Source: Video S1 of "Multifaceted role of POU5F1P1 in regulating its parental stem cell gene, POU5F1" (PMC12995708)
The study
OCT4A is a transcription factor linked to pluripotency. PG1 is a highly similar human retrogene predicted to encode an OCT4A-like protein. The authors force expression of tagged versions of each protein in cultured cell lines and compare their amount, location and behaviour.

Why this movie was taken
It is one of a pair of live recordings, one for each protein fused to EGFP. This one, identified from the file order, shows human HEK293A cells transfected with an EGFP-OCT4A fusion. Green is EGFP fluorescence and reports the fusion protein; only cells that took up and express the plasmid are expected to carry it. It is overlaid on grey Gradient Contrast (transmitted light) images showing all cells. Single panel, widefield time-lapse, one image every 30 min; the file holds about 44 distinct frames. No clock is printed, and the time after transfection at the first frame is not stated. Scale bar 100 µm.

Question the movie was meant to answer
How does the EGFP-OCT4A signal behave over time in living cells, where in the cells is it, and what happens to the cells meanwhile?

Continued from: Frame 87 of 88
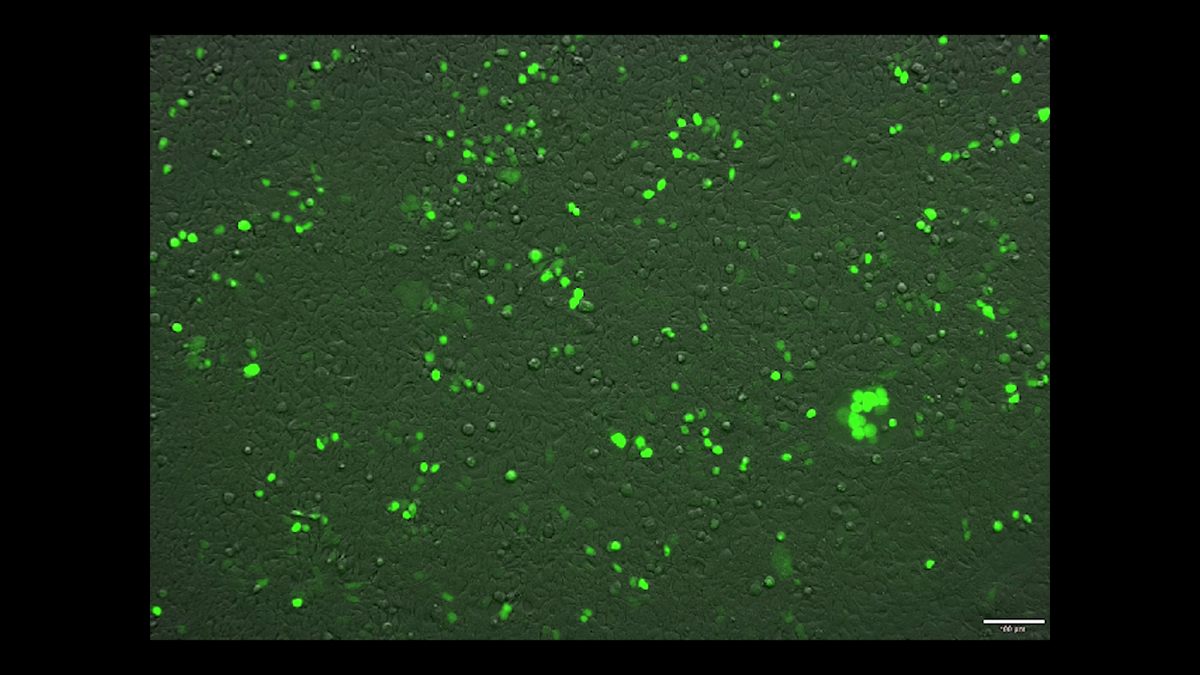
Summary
HEK293A cells transcribe the plasmid, make EGFP-OCT4A and apparently import it into their nuclei, where synthesis competes with breakdown and dilution by division. At 0 h, a minority of cells in separate islands glow very unequally, probably reflecting plasmid dose. Detectable signals rise from about 40 to 100 by 3 h and 245 by 12.5 h, then hold steady. The islands merge by 5.5 h and the last gap closes by about 8 h, too fast for proliferation alone, so migration and spreading dominate. Carriers divide and both daughters keep protein, as at 3 to 4.5 h, 8.5 to 9 h and 13.5 to 15.5 h.

A giant cell without clear signal rounds at 4.5 h, blebs and respreads. A weak giant patch appears beside it at 6.5 h, becomes a lobed cluster by 7.5 h and approaches saturation by 9.5 h. Its lobes round up by 15.5 h, form a rosette of about eight to ten by 18.5 h, then an open arc by 21.5 h, when some lobes have dimmed. A dim giant loses over half its signal, rounds near 18.5 h and respreads undivided. Some rounded cells fragment or disappear, but the monolayer stays intact. Times count from the first frame, not from transfection.

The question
The movie answers the question partly. EGFP-OCT4A mostly occupies compact, nucleus-sized ovals (frames 1, 23, 63, 87), spreading through the cell at divisions and returning to both daughters. Nuclear localisation is therefore well supported, but no DNA stain proves it, and widefield glare and saturation hide weak cytoplasmic protein. Carriers increase for about 12 h, then a plateau follows without population-wide loss, although single cells brighten or fade. Declining background may help reveal faint carriers, but it keeps declining through the plateau. Carriers move, join the sheet and divide (frames 13, 39, 63), while rounding and probable death also affect cells without clear signal. The companion recording, taken from file order as EGFP-PG1, shows about half as many detectable signals and several-fold less total signal by the end. Its gaps also close within hours and it too contains giant rounded cells, so those behaviours are not specific to OCT4A. One field each, with unknown dose, cannot establish protein half-life or effects on growth or survival without an EGFP-only control and tracked cell counts.

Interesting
1. A giant carrier fills many nucleus-sized lobes within about 2 h, soon after a giant at the same place rounds and respreads (frames 23, 31, 39). Failed division would provide several nuclei, and in other work plasmid was expressed only after mitosis [PMC8776997]. Fusion with an adjacent flat cell could also explain it. Multinucleation is likely, its cause unknown; unlabelled giants argue against OCT4A being required. Live DNA and membrane markers, mixed-colour populations for fusion and an EGFP-only control would test this.

2. Bright and dim lobes lie within the same apparent cell outline (frame 87). At least one dim lobe began as a separate neighbouring carrier, so it may overlap or have fused; others might differ in import, chromatin binding or focus. Confidence is low. Confocal stacks with lamin and membrane markers, plus photobleaching of single lobes, would decide.

3. Protein balance differs between cells. Two daughters of one division brighten in parallel by 7.5 h (frames 23, 31), while one dim giant loses over half its signal by 15.5 h and another only about a quarter (frame 63). Shared inherited plasmid, and different expression or degradation, could explain this. Confidence is moderate for the changes, low for the cause. Lineage tracking with volume-corrected fluorescence, a co-expressed stable reporter and proteasome inhibition would separate these.

